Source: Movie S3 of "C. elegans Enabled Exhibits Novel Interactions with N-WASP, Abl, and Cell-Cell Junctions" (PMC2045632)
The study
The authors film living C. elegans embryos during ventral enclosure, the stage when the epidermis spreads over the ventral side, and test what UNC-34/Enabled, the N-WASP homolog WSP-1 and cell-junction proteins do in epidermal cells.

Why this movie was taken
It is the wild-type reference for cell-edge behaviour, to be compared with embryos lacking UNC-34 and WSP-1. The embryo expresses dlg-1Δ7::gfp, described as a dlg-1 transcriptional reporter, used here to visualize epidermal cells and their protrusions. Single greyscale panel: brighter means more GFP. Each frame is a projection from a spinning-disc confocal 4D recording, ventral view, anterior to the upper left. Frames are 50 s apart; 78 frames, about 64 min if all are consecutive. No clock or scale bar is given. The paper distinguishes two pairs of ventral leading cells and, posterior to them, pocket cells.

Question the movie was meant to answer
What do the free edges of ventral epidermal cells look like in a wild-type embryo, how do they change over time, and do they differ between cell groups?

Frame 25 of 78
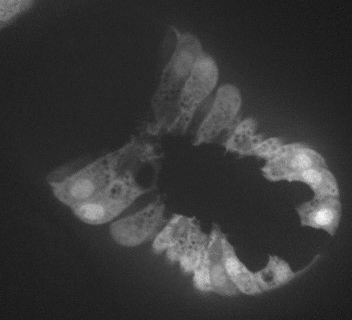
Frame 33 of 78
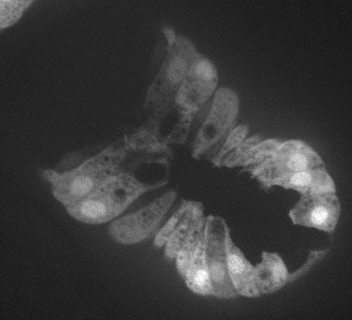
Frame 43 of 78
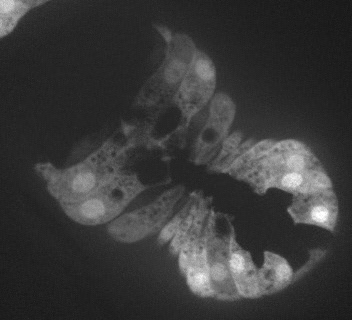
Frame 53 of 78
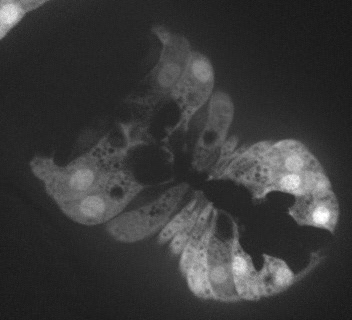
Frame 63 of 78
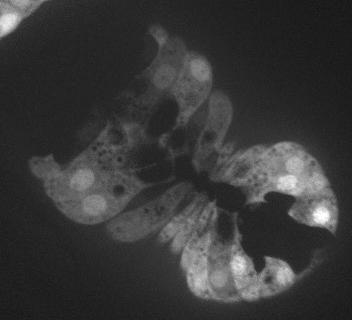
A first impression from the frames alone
Compact round bodies inside separate epidermal cells may be engulfed apoptotic neuroblasts. Seen: a few cells each gain one sharply bounded, roughly round dark body, clearly larger than the cytoplasmic granules and enclosed on all sides by that cell's cytoplasm. The bodies appear at about frame 25 (leading cluster, rear pocket cell) and frames 31-33 (cell behind the other leaders). The leading-cluster body stays clear for tens of minutes and is hard to find by frames 75-78. Established: some ventral embryonic cells die around this stage, and ventral epidermal cells can engulf their corpses. Inference: these bodies could be phagosomes, a different class from the large dark areas at the cell fronts. The epidermis would then be clearing corpses while it migrates, and mutants lacking actin regulators could be affected in both processes. The notes merge all dark areas into one class.

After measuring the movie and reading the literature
Migrating embryonic skin cells probably swallow dead cells
In one normal worm embryo, three separate skin cells each gain one small round body within a few minutes while spreading over the belly and still hold it at the end of the film, which probably, but without a test of cell death here, is the already described clearing of dead cells.

What is not tested comes first. These files hold no death marker, no phagosome marker, no ced-3 embryo and no z-stack, so whether the bodies are corpses, where they came from and whether they are closed above and below cannot be settled here.

What is seen is firm. While the epidermis spreads in one wild-type embryo, three well-separated cells each acquire one compact GFP-free body. A search for dark spots enclosed by bright cytoplasm returned three tracks of at least 20 frames, exactly the three the first reader named. The rear pocket cell's hole goes from no contrast to full contrast between frames 23 and 25, the leading cell's between 29 and 31; the third forms more gradually. Repeated frames, drift, saturation and bleaching do not explain this.

Something happens in the cell at each onset, three of three, but in three forms: a lip closing over the hole in the pocket cell, a bright crescent in the leader, a bright patch beside a pit in the third cell. Only the first is a clear cup. A fourth dark body, in the opposite leader, did not become persistent.

Several measurements count against digestion of a corpse. None of the three bodies disappears, two do not shrink clearly, and they are small. The leader body, said to fade, is still enclosed at frame 78.

In the single unc-34;wsp-1 embryo, two leading cells also enclose a round body. One visibly closes two arms and later loses the hole; the other body grows. In the UNC-34::GFP movie a ring persists in the posterior epidermis, close to junctions, and is only indirect support.

The source paper says that UNC-34::GFP surrounds apoptotic cells as epidermal cells engulf them and shows it after enclosure in Figure S6; its text does not discuss the bodies in Movies S3 and S4. Others have described corpses C1-C3 eaten by named ventral epidermal cells at the start of enclosure, closing in 4-8 minutes and appearing as dark spheres in labelled cytoplasm.

I judge engulfed corpses the best explanation at about 70%, by inference from onset, shape, place and time. Macropinosomes and dents from living cells remain possible. For the wild type this is known biology. The one open point is uptake in an embryo deficient in both actin regulators, which rests on two cells of one embryo. Phagosome and death markers, with ced-3 as control, would decide both.

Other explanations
Macropinosome or fluid vacuole (about 14%): fits lip, quick closure, small size and lack of shrinkage, best for the pocket body. Against: one large body per cell and persistence over 40 min; in mmc5 arms close round an existing round profile.
Dent from a living neuroblast or thin cytoplasm over one (about 12%): the leader core is at the level of the GFP-free gap (45-54 against 43-52), so GFP may be missing above and below. Fits the growth of the larger mmc5 body. Against: sudden onset, stable roundness and position near the nuclei. It remains the better candidate for the large irregular front areas, some of which also close, so enclosure alone does not separate the classes.
Enlarged yolk or lysosome-related granule (about 3%): against, sudden onset and size.
Imaging artefact (<1%): a check and separate onset times.

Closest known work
NEAREST: PMC6107108 (opened, passages): C1 engulfed by ABplaapppa, C2 by ABpraapppa, C3 by ABplaapppp, dying shortly after ventral enclosure starts at about 320-330 min. Same stage and tissue, with engulfment markers that this movie lacks.
PMC2045632 (source, opened): epidermal cells engulf corpses with UNC-34::GFP rings; post-enclosure, other reporter, Movies S3/S4 not scored.
PMC3260314 (opened, passages): C1-C3 in three adjacent hypodermal cells; nascent phagosome a dark sphere in a GFP-positive cell. Here the three cells are far apart, so they are not simply C1-C3.
PMC8769646 (opened, passages): dark discs, engulfment 4-8 min; also follows C4 and C5. I did not establish whether these match the cell behind the leaders or the rear pocket cell.
PMC2672617 and PMC3962447: abstract openings only; other regulators of engulfment.
LEFT AS NEW: nothing in kind for the wild type; only that body uptake is seen in one unc-34;wsp-1 embryo. Searches in checks showed no paper testing that.

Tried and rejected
Duplicates, drift, saturation and bleaching as cause: rejected. Loss of the leader body by frames 75-78: rejected. Frame 25 as onset of the leader body: rejected. Backward radial tracking wanders before onset (leader 18-29, pocket 18-23), so the jump is used only with the images. Blob search in mmc5: 267 tracks, 10 of them at least 20 frames long, so the detector is not specific there (brighter display, saturation, more contrasted granules); genotypes were not compared by count. The rear hole in mmc5 forms as neighbouring edges meet across a gap at 60-64 and is not counted. The claim that clearance proceeds normally in the mutant was dropped (1 of 2).

